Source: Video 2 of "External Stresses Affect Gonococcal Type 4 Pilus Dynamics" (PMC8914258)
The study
The authors fluorescently label the type 4 pili of living gonococci, film them, and measure pilus production, elongation, retraction and length with and without external stresses such as antibiotics, hydrogen peroxide and acidic pH.

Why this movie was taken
It compares control cells (left, labelled "control") with cells treated with azithromycin, an inhibitor of translation (right, "azi"). According to the methods, treatment was at twofold MIC (0.256 µg/ml) for 2 h before and 1 h during labelling; controls received solvent only. The strain (Ng226) carries a cysteine in the major pilin PilE, which binds Alexa Fluor 488 maleimide (shown in white). The dye marks pilus fibres and also pilin in the cell envelope, so cell bodies are bright and short pili are hard to see. Cells lie between a cover glass and an agar pad; spinning disc confocal, 100x objective. Frames are 0.05 s apart (150 frames, about 7.5 s); playback is 3x speed according to the legend. Scale bars 2 µm.

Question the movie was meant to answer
Does azithromycin treatment change the number, length or movement of pili compared with control cells?

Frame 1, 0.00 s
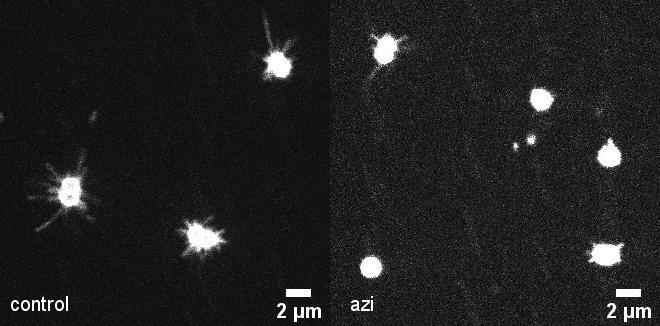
Gonococci build type 4 pili from PilE subunits held in the inner membrane. The ATPase PilF drives their assembly into a fibre that passes out through the PilQ pore, and PilT drives disassembly, returning subunits to the membrane pool. In other work, retraction runs at around 1–2 µm/s [PMC3691265] and pulls cells across surfaces and into colonies. Because pilin is recycled, pili could keep cycling for a time without new protein. The experiment asks what remains after about three hours with azithromycin, which blocks translation of PilE and any short-lived machinery or regulators.

At the start, the three control cells are heavily piliated: dye-labelled pilin fibres radiate from most of each envelope, the longest on two of them reaching about 3 µm. The five treated cells carry fewer and mostly shorter pili. Two are smooth, one has a single stub, one has stubs at its corners, and one still bears several fibres, including a faint curved one of roughly 2–3 µm, so assembly has not failed equally everywhere. Their bodies remain bright, so labelled pilin is still present, although the grainier background suggests different display scaling, which prevents comparing amounts. Pili hidden in the envelope glare may be missed. Small labelled particles near the treated cells are probably shed vesicles or pilus fragments. One frame cannot show whether the stubs are growing, retracting or stalled.

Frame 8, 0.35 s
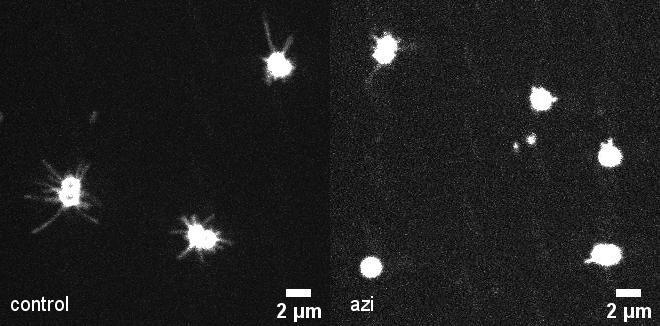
Pili are still being both extended and withdrawn after azithromycin, so the treated cells keep working assembly and disassembly machinery even though they display fewer fibres. One previously smooth treated cell pushes out a pilus stub that lengthens steadily to about 0.4–0.5 µm, roughly 1 µm/s. The cell with corner stubs loses those on one side within about 0.2 s while another stub on the opposite side lengthens, so neighbouring machines act independently. PilF-driven assembly and PilT-driven retraction probably explain this, with subunits drawn from existing membrane pilin; a fibre tilting into or out of focus could mimic part of either change. The remaining smooth cell shows no pili.

In the controls, several fibres around the two most piliated cells lengthen by a few tenths of a micrometre, at a broadly similar pace. This tentatively points to fewer or shorter extension events after treatment rather than stalled motors. The bodies barely shift, so these movements yield no obvious net pull.

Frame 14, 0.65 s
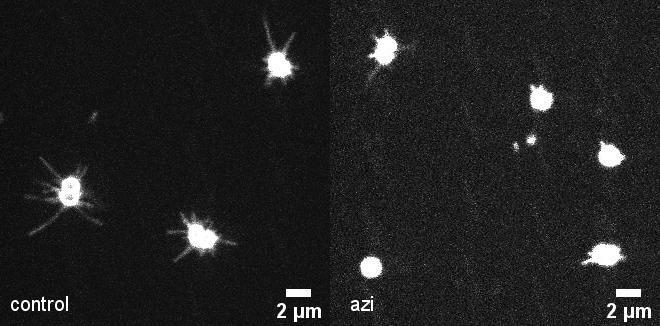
After azithromycin, pili keep turning over within fractions of a second, so at least some treated cells still complete extension–retraction cycles. The cell that began with a single stub withdraws it by about 0.55 s, while it pushes out a stub on its right flank and a small one beside the old site. On the cell above it, the lateral stub that had grown from a smooth outline disappears between 0.50 and 0.60 s as short prongs lengthen on its upper edge. The elongated cell instead keeps extending its left-hand pilus, to nearly 1 µm, and short stubs appear there and on the most piliated treated cell. Loss within two or three frames fits fast PilT-driven retraction, though tilting out of focus could contribute. Returned pilin probably feeds new assembly.

Control fibres mostly keep lengthening: several gain 0.3–0.45 µm in 0.3 s, about 1–1.5 µm/s. Motor speed therefore looks little affected, and earlier switching to retraction could keep most treated pili short, but this sample is small. One treated cell stays bare.

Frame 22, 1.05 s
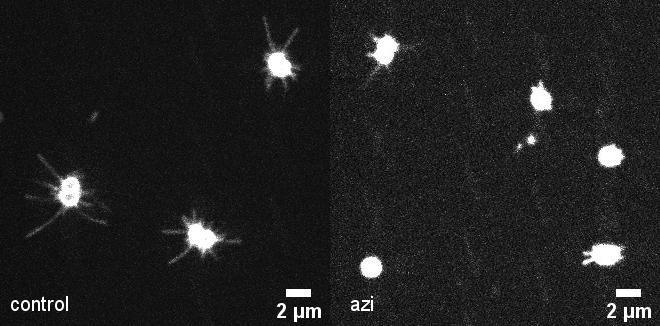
Treated gonococci still make and remove pili, and one cell has now nearly cleared its surface. Its two stubs went separately: the upper one shrank mostly between 0.65 and 0.90 s, while the right-flank one lengthened to about 0.5 µm by 0.90 s and was almost gone by 1.05 s. Each machine therefore seems to switch on its own, and this stub probably lived only about 0.6 s. The cell above it swaps prongs along its upper edge, one shortening after 0.80 s as another emerges beside it. The elongated cell carries a longer assembly run: its left-hand pilus, growing since the start at about 0.9 µm/s, peaks near 1.2 µm at 0.80–0.90 s and begins to shorten, as a second prong lengthens beside it.

Control cells mostly keep extending: several fibres gain about 0.3–0.4 µm in 0.4 s, roughly 0.8–1 µm/s, and the upper cell pushes out new fibres below, though a few short fibres elsewhere shrink. Shorter extension runs, rather than slower motors, could therefore keep most treated pili short, probably because less pilin is available, though a shift in the balance of PilF and PilT activity would look alike. The bare treated cell stays bare.

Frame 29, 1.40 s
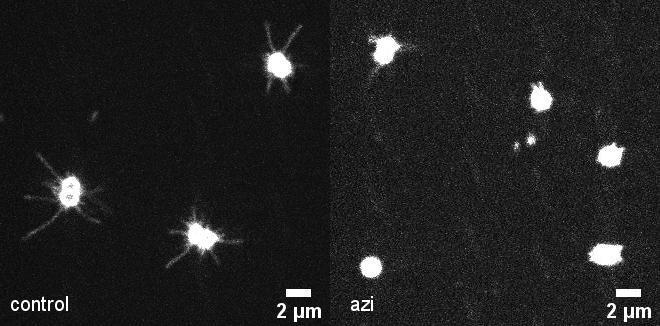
Fast retraction now dominates on one treated cell while another restarts assembly, so azithromycin has not locked either machine. The elongated cell withdraws its two neighbouring left-hand pili almost together between about 1.10 and 1.40 s. They lose some 0.4 and 0.6 µm, at roughly 1.5–2 µm/s, in the range reported elsewhere for PilT-driven retraction [PMC3691265]. The cell that had nearly cleared its surface pushes out new stubs on its upper right edge from about 1.10–1.20 s, so its earlier loss was a pause in a cycle; recycled membrane pilin probably supplies them. The most piliated treated cell loses a left-hand stub but thickens its upper-left one, and its faint lower fibre keeps about the same length.

Control cells now mix both phases: some fibres shorten by about 0.5 µm while neighbours lengthen by 0.3–0.4 µm. This tempers my contrast between extending controls and cycling treated cells; the clearer difference is that control pili reach greater lengths before turning back. The bare cell stays bare.

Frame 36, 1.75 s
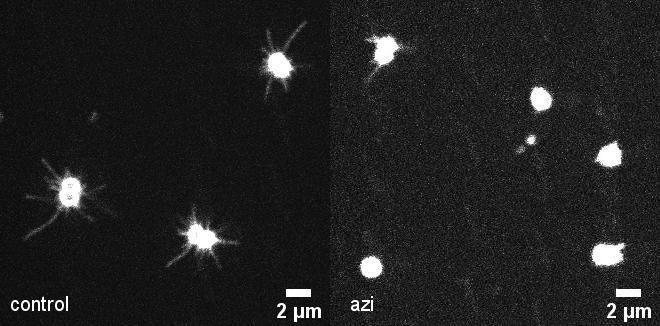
Retraction now dominates in both groups, but only in treated cells does a short run of it clear the surface. The treated cell with prongs along its upper edge withdraws them one after another, keeping little more than one corner stub by about 1.65 s and none by 1.75–1.80 s. The cell that restarted assembly loses its outer stub but keeps the upper one and forms a small left-hand point. On the elongated cell, an upper-right prong lengthens as the left side smooths. Neighbouring machines thus still switch independently.

Control pili on two cells shorten by roughly 0.6–0.8 µm at about 2 µm/s yet remain long, while the upper cell extends two fibres by about 0.5 µm. Similar retraction runs would erase treated stubs, so low pilus number may partly follow from short length, probably through limited pilin.

The most piliated treated cell keeps its lower fibre. The smaller free particle shifts and blurs, consistent with unattached debris. The bare cell remains bare.

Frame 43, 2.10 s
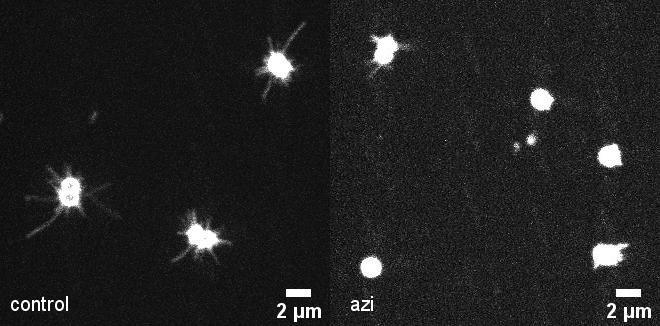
Treated gonococci keep reusing their pilus machinery: the cell that cleared its surface by about 1.75–1.80 s forms a small point on its right flank, just apparent by 2.10 s, so the gap was probably a pause of about 0.3 s. The cell below it loses its left stub by about 1.90–2.00 s and gradually withdraws its upper one from about 1.85 s, while a small lower-right point emerges, again showing independent switching. The elongated cell lengthens its upper-right prong by about 0.2–0.3 µm and gains a small lower-left stub. The most piliated cell keeps its right fibre while its lower one retracts modestly.

Control cells retract several pili by 0.4–0.8 µm at roughly 1.5–2 µm/s. The longest fibres of two cells barely shorten, whereas the third cell's longest loses about 0.5 µm. The left cell meanwhile extends two right-hand fibres by perhaps 0.4–0.6 µm, though their faintness makes focus change possible. Comparable retractions thus still leave controls heavily piliated, consistent with a larger reserve of polymerised pilin rather than slower motors. The bare treated cell remains inactive, perhaps with little usable pilin or no active machines.

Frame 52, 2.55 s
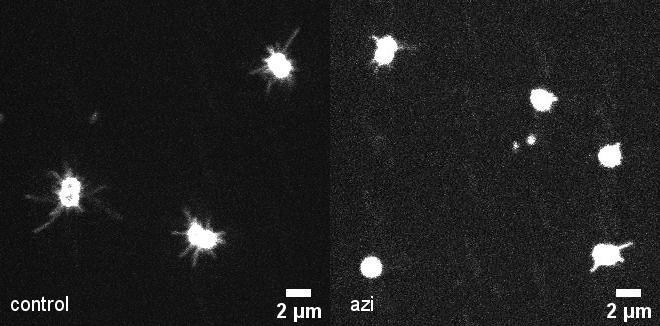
Several treated gonococci are now in a growth phase while the controls take their longest pili back in, so azithromycin has not locked the system into retraction. The elongated cell extends its upper-right prong and lower-left stub by about 0.3 µm each, while the bulge beside the prong recedes. The cell with the new right-flank point lengthens it similarly. This pace, roughly 0.6–0.8 µm/s, is compatible with PilF-driven assembly from membrane pilin. The cell below sharpens its upper corner as its lower one blunts. The most piliated treated cell loses most of its lower-left fibre but keeps the right one.

In controls, the longest fibre of each of the three cells shortens by about 0.7 µm, roughly 1.5–1.7 µm/s, so the near-constant length of two of them at my last note was only temporary. The third cell also swaps fibres: its lower-left one shortens while a left-hand one appears by about 2.40 s. Control cells stay heavily piliated, probably because more machines and longer fibres buffer each retraction. The bare treated cell is unchanged.

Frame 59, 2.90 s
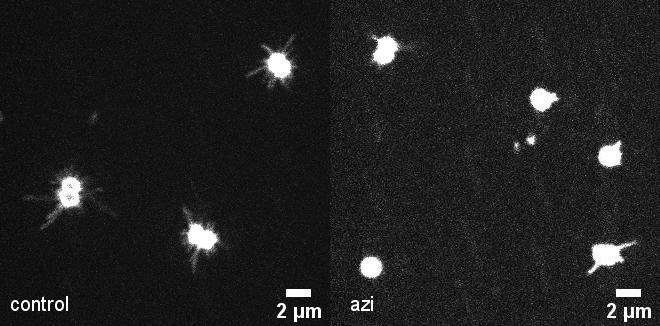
Treated gonococci can sustain a single assembly run: the elongated cell lengthens its upper-right pilus by another 0.3 µm, to about 1.5 µm, with steady growth at roughly 1 µm/s, and extends its lower-left one by a similar amount. PilF-driven assembly is therefore still capable of near control-like speeds and moderate lengths; pilin supply probably differs between cells or sites. The cell above it extends its corner stub by about 0.2 µm, and its upper neighbour keeps its right-flank pilus. The most piliated treated cell withdraws its lower stubs and the bright short stub over its right side, while the faint fibre there keeps its length and brightness, so it is probably stalled or lying out of focus.

Control cells retract several long pili by about 0.5–0.6 µm, near 1.5–2 µm/s. One loses most of its side fibres yet lengthens its lower pilus; another adds an upper-left fibre as its longest shortens. Controls can thus thin out sharply too, weakening my claim that many machines buffer retraction. The bare treated cell remains bare.

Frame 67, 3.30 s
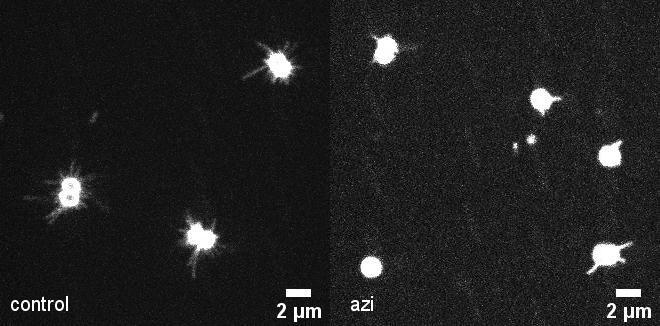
One treated gonococcus now shows a complete reversal on a single pilus. The elongated cell extends its upper-right fibre by another 0.2 µm until about 3.05 s, then shortens it by about 0.5 µm by 3.30 s, near 2 µm/s. Switching takes no more than a frame or two, so that site probably exchanges PilF-driven assembly for PilT-driven disassembly almost immediately. Its lower-left pilus stays long, again showing independent control. The cell with the right-flank point lengthens it slightly and, from about 3.10 s, grows a second stub on its lower edge to about 0.4 µm, while its neighbour extends its corner stub slightly. Treated cells can thus still initiate pili, presumably from existing pilin.

Control cells swap fibres on a larger scale: the upper one lengthens two left-hand pili by about 0.4 µm as its upper-right one shortens. The left one retracts its lower-left pilus by about 0.8 µm but displays new short fibres above. Frequent new starts probably help keep control cells piliated. The bare treated cell still shows none.

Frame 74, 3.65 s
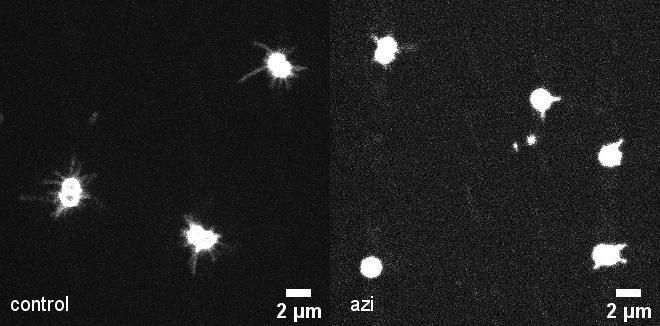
Azithromycin-treated gonococci now withdraw and extend pili on different cells. The elongated cell, the longest-fibred of the treated group lately, shortens both of its major pili. The lower-left one loses about 0.6 µm over the interval, roughly 1.7 µm/s. The upper-right one nearly holds its length until about 3.45 s, then loses some 0.4 µm, so its retraction came in two steps with a brief pause. PilT probably stalls or disengages and then re-engages. The body stays put while pili on opposite sides retract, so these fibres are probably unattached or their pulls balance.

The cell with the right-flank point instead lengthens its lower pilus by about 0.3–0.4 µm, near 1 µm/s, keeping the flank one almost steady. This is control-like assembly, presumably from existing pilin.

The upper control cell extends left and right fibres by 0.3–0.6 µm while its upper-right one recedes. The left control resumes growth on a left-hand pilus that had held near 2.9 µm for about 3 s, so control pili can also pause before further assembly; it lengthens upper fibres but loses lower ones, though a slight change in focus on its body may contribute. The bare treated cell remains bare.

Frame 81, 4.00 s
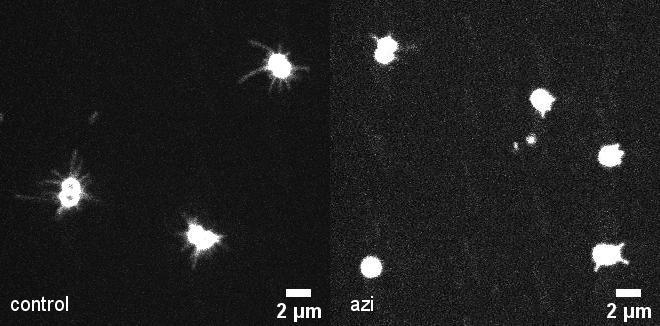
Several treated gonococci have turned from growth to retraction while two of the controls keep extending. The cell with the flank and lower pili withdraws the flank one first, losing about 0.4 µm from around 3.65–3.75 s, but holds the lower one until about 3.90 s, then shortens it by some 0.2 µm in 0.1 s. Two sites on one cell thus reverse separately, which a switch at each machine explains better than a cell-wide signal. The neighbour shortens its corner stub by about 0.4 µm as a small prong appears beside it. The elongated cell goes the other way: its two major pili stop shortening at about 3.75–3.80 s, still well clear of the envelope, and fibres at or beside both sites lengthen again by about 0.2 µm as its lower-right prong extends modestly. Retraction can therefore give way to new assembly before a pilus is fully withdrawn, unless neighbouring machines have taken over.

The upper control cell lengthens its upper-left and right pili by about 0.3–0.4 µm. Its left-hand fibres look curved, so they are probably flexible and not under tension. The left control extends its left and upper pili by 0.3–0.5 µm, near 1–1.4 µm/s, while the third retracts its lower one by about 0.5 µm. The bare treated cell remains bare.

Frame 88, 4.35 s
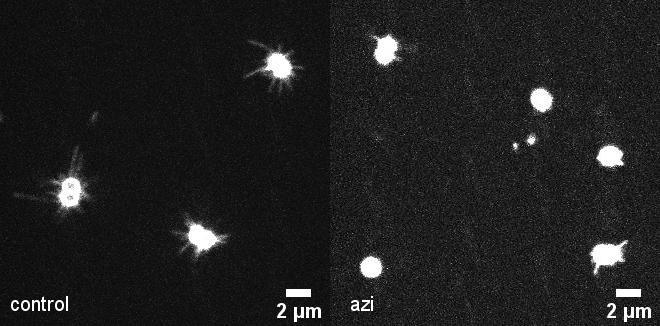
One treated gonococcus has again withdrawn every pilus it showed, while the elongated one divides its pilin between retraction and growth. The first cell loses its flank stub by about 4.20 s. Its lower pilus keeps shrinking by about 0.4–0.5 µm at roughly 1.5 µm/s, leaving a smooth outline by 4.35 s. This is its second clearing, so smooth treated cells can be between bursts of assembly rather than permanently inactive. Its neighbour loses its corner stub by about 4.25 s but keeps a small prong.

The elongated cell retracts most of its lower-right prong while extending its upper-right and lower-left pili by about 0.3 µm each, near 0.9 µm/s. Subunits from the first may feed the others, though the movie cannot trace them.

Controls also mix phases. The left cell extends its upper fibres by about 0.4 µm as lower ones recede, and the third loses much of its lower pilus while lengthening a right-hand one. Retraction there still leaves many fibres. The bare treated cell is unchanged.

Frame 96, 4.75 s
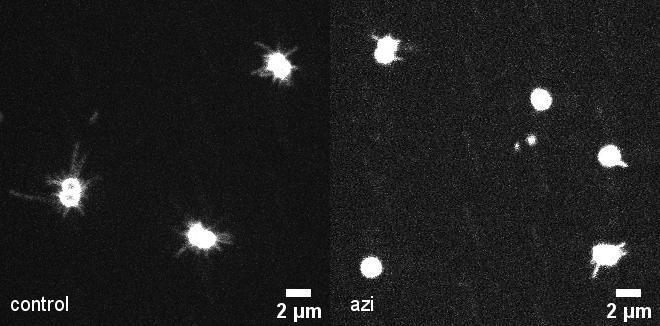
Azithromycin-treated gonococci again run opposite pilus phases side by side, and one cell concentrates its growth on a single site. That cell, below the recently cleared one, steadily extends its small lower prong by about 0.4 µm, near 1 µm/s, while its left-hand point recedes after about 4.60 s. It is left with a rounded body and one pilus. Assembly at one machine therefore continues while a neighbouring site empties, perhaps with recycled pilin. The elongated cell extends its lower-left pilus by about 0.2 µm but shortens the upper-right one by some 0.3 µm, mostly after 4.55 s, as a small stub becomes visible beside it.

The cleared cell stays smooth throughout, a longer gap than its earlier 0.3 s pause, so restart times vary, probably because initiation is random or pilin is scarce.

The upper control cell retracts its two long left-hand pilus fibres by about 0.6–0.8 µm while lengthening an upper-right one; the left control extends its longest by about 0.3 µm. The bare treated cell remains bare.

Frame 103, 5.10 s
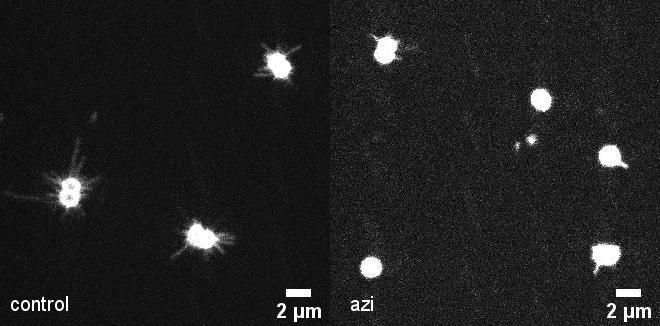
Treated gonococci retract nearly everything on the elongated cell while the control cells lengthen their longest pili. The elongated cell withdraws its upper-right pilus and the small stub beside it almost together. Both have merged into a nearly smooth flank by about 5.00–5.10 s, and the cell then shortens its lower-left pilus by roughly 0.3–0.4 µm, mostly after 4.90 s. Such staggered losses fit separate PilT-driven switches at neighbouring machines. The cell above extends its single pilus only slightly further, to about 0.7 µm by 5.00 s, and then keeps it there, so assembly has probably paused without PilT engaging, perhaps for lack of pilin. The twice-cleared cell has now stayed almost smooth for about 0.75 s.

The left control extends its left and upper fibres by about 0.4 µm each, near 1 µm/s, and the third lengthens its lower-left pilus by a similar amount. The upper control extends its upper-right fibre but thins elsewhere. Continued extension of already long pili again suggests more available pilin in controls. The bare treated cell remains bare.

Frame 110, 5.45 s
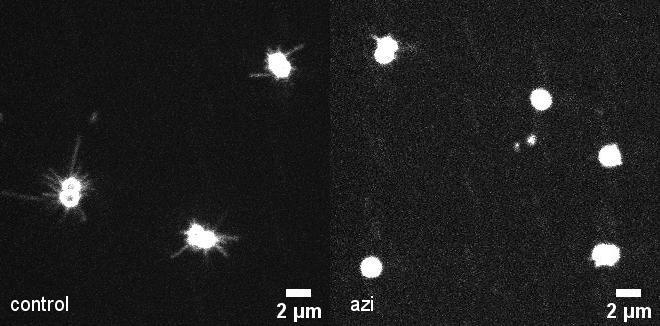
Retraction now takes the last prominent pili from two treated gonococci, leaving that side almost smooth again. The cell below the twice-cleared one holds its single pilus until about 5.15 s, then shortens it by some 0.4–0.5 µm within 0.2 s, near 2 µm/s, leaving only a corner by 5.45 s. Its growth pause thus ended in rapid disassembly, probably once PilT engaged. The elongated cell retracts its lower-left pilus to a small bump, mostly between 5.20 and 5.35 s, at a similar pace. The near-coincidence is probably chance, as these cells are separate. The twice-cleared cell has stayed smooth for about 1.1 s and the bare one remains bare; scarce pilin or infrequent initiation could explain this.

The upper control loses several short fibres but extends its left one by about 0.3–0.4 µm. The third lengthens its right-hand pili similarly, and the left control keeps its longest two. Controls therefore remain piliated through comparable turnover, again locating the difference in pilus number and length rather than retraction speed.

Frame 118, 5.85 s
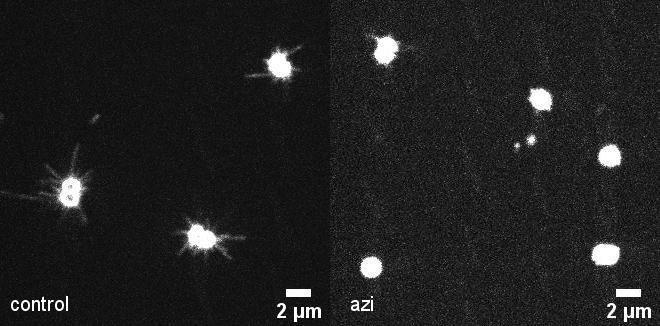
The twice-cleared treated gonococcus restarts pilus assembly after about 1.3 s without visible fibres. A small bump appears on its lower-right edge by about 5.70 s and a second point at its upper left by 5.80 s, giving it an angular outline by 5.85 s. Its long gap was therefore a pause, and its assembly sites remain competent. Infrequent initiation, perhaps from scarce pilin, explains this better than lost machinery.

The cell below loses its lower-right corner by about 5.70 s while briefly sharpening its upper one, which is then withdrawn by 5.80–5.85 s. The elongated cell keeps its lower-left bump until about 5.80 s before it too becomes smooth. The bare cell remains bare.

The left control shortens its long upper pilus by about 0.7 µm, near 1.7 µm/s, while extending an upper-left one. The third extends its right-hand pilus by about 0.6 µm, near 1.4 µm/s, as its lower-left one retracts. Controls exchange whole long fibres, whereas treated cells exchange mostly stubs.

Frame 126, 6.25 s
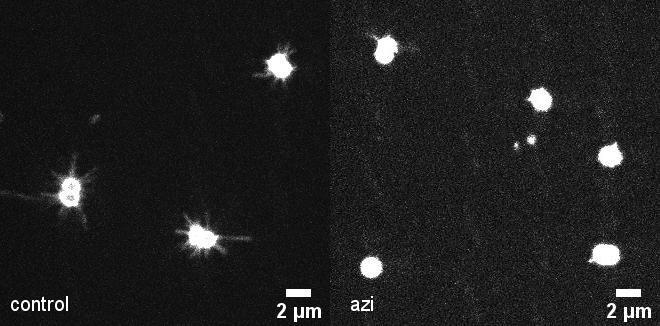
Assembly runs at single sites on three separate treated gonococci, restarting on two of them, so even cells that had just become smooth keep competent pilus machines. The twice-cleared cell withdraws its lower-right point by about 6.00–6.10 s but keeps lengthening the left-hand point that appeared with it, to about 0.3 µm. The cell below raises an upper stub and the elongated one a lower-left stub from about 6.00–6.10 s; each reaches roughly 0.3–0.4 µm by 6.25–6.30 s, a pace near control extension. The elongated cell's earlier lower-left bump was nearby, so the same machine may be firing again. The near-coincident starts are probably chance. With only one clear site active per cell, infrequent initiation, perhaps from scarce pilin, still fits. The bare cell shows none.

The upper control shortens its left and upper-right fibres by up to about 0.6–0.7 µm, near 1.6 µm/s, and the left one shortens its upper pilus similarly. The third extends its right-hand pilus by about 0.4–0.5 µm while its lower-right one recedes. All three nevertheless keep many fibres.

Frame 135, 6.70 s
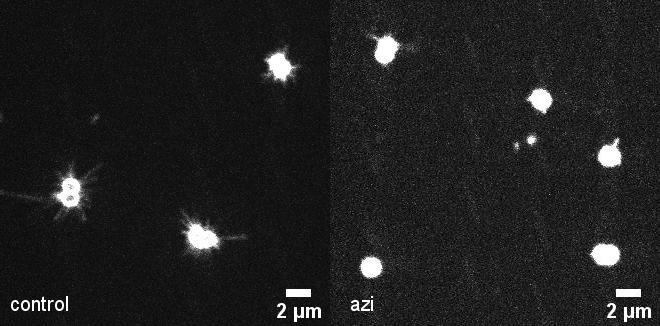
Treated gonococci again commit to one main pilus while neighbouring sites appear only briefly. The cell with the upper stub lengthens it steadily by about 0.35 µm to 0.6 µm, near 0.8 µm/s, which fits PilF-driven assembly from existing pilin; a left-hand point on the same cell sharpens around 6.50 s and then recedes. The twice-cleared cell extends its left stub to about 0.4 µm by 6.40 s, then begins to shorten it as a lower-right point grows from about 6.50 s, so two sites overlap but switch at different times. The elongated cell withdraws its lower-left stub by 6.40–6.45 s, only shortly after its start, shows a small lower-right point and is nearly smooth by 6.65 s. The bare cell is unchanged.

In controls, the third cell holds its right-hand pilus near full length until about 6.50 s, then shortens it by some 0.3–0.4 µm while an upper-left one lengthens. The left control retracts its upper pilus by about 0.7–0.8 µm yet keeps a left-hand fibre at least 4.8 µm long, running beyond the field, far longer than any treated pilus seen here.

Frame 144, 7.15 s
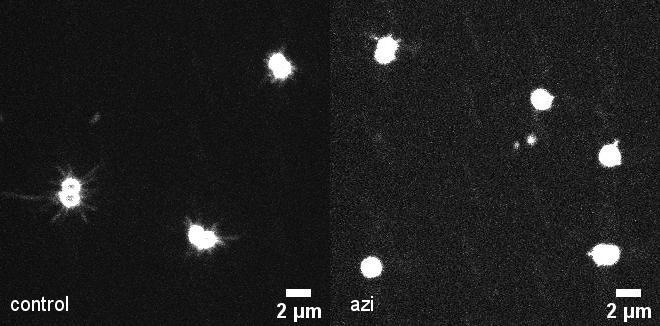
One treated gonococcus clears its surface for a third time and soon starts again at a different site, so assembly without ongoing translation is intermittent rather than abolished. The twice-cleared cell withdraws its left stub and lower-right point by about 6.90 s, stays smooth until roughly 7.00 s, then raises a new point on its right flank by 7.10 s. The cell below carries its upper pilus on to about 0.8 µm by 6.90–7.00 s, then shortens it by some 0.25 µm, a direct turn from growth to retraction that probably marks PilT engaging. The elongated cell starts a left-hand point at about 7.00 s, reaching nearly 0.3 µm. The most piliated cell keeps its upper-left fibre at about the same length and shows a small upper-right prong; the bare cell remains bare.

In controls, retraction mostly dominates: the upper cell loses several short fibres, and the third shortens its upper-left and right pili by about 0.3–0.6 µm. The left one keeps its very long fibre, whose tip is only now returning to the edge of the field. Even thinned, controls carry longer pili.

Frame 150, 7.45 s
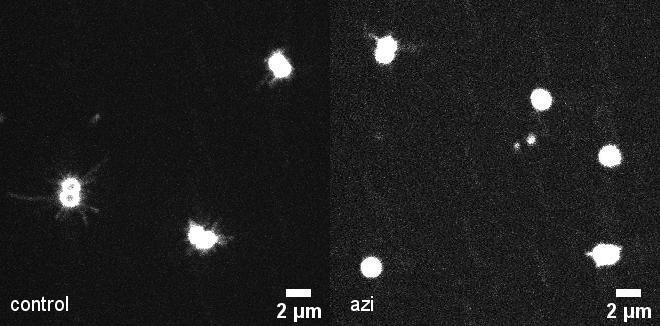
Retraction clears two treated gonococci as the movie ends, while another still assembles pili. The thrice-cleared cell keeps its right-flank point until about 7.30 s and is smooth by 7.45 s. The cell below withdraws its upper pilus by about 0.4 µm over 0.25–0.3 s, roughly 1.5 µm/s, which fits PilT-driven disassembly. The elongated cell lengthens its left stub to about 0.5 µm and sharpens a lower-left point, while the most piliated cell keeps its upper-left fibre, extending it by 0.1 µm at most, as its upper-right prong recedes. The bare cell never showed a pilus.

In controls, the left cell's longest pilus withdraws its tip further into view, leaving about 4 µm, and the third shortens its right-hand pilus by about 0.4 µm. The upper cell adds a lower-left fibre.

After azithromycin, then, these cells show fewer, mostly shorter pili, while extension and retraction speeds overlap with those of controls. Limited usable pilin and rarer initiation probably explain this, though three controls and five treated cells cannot separate them.

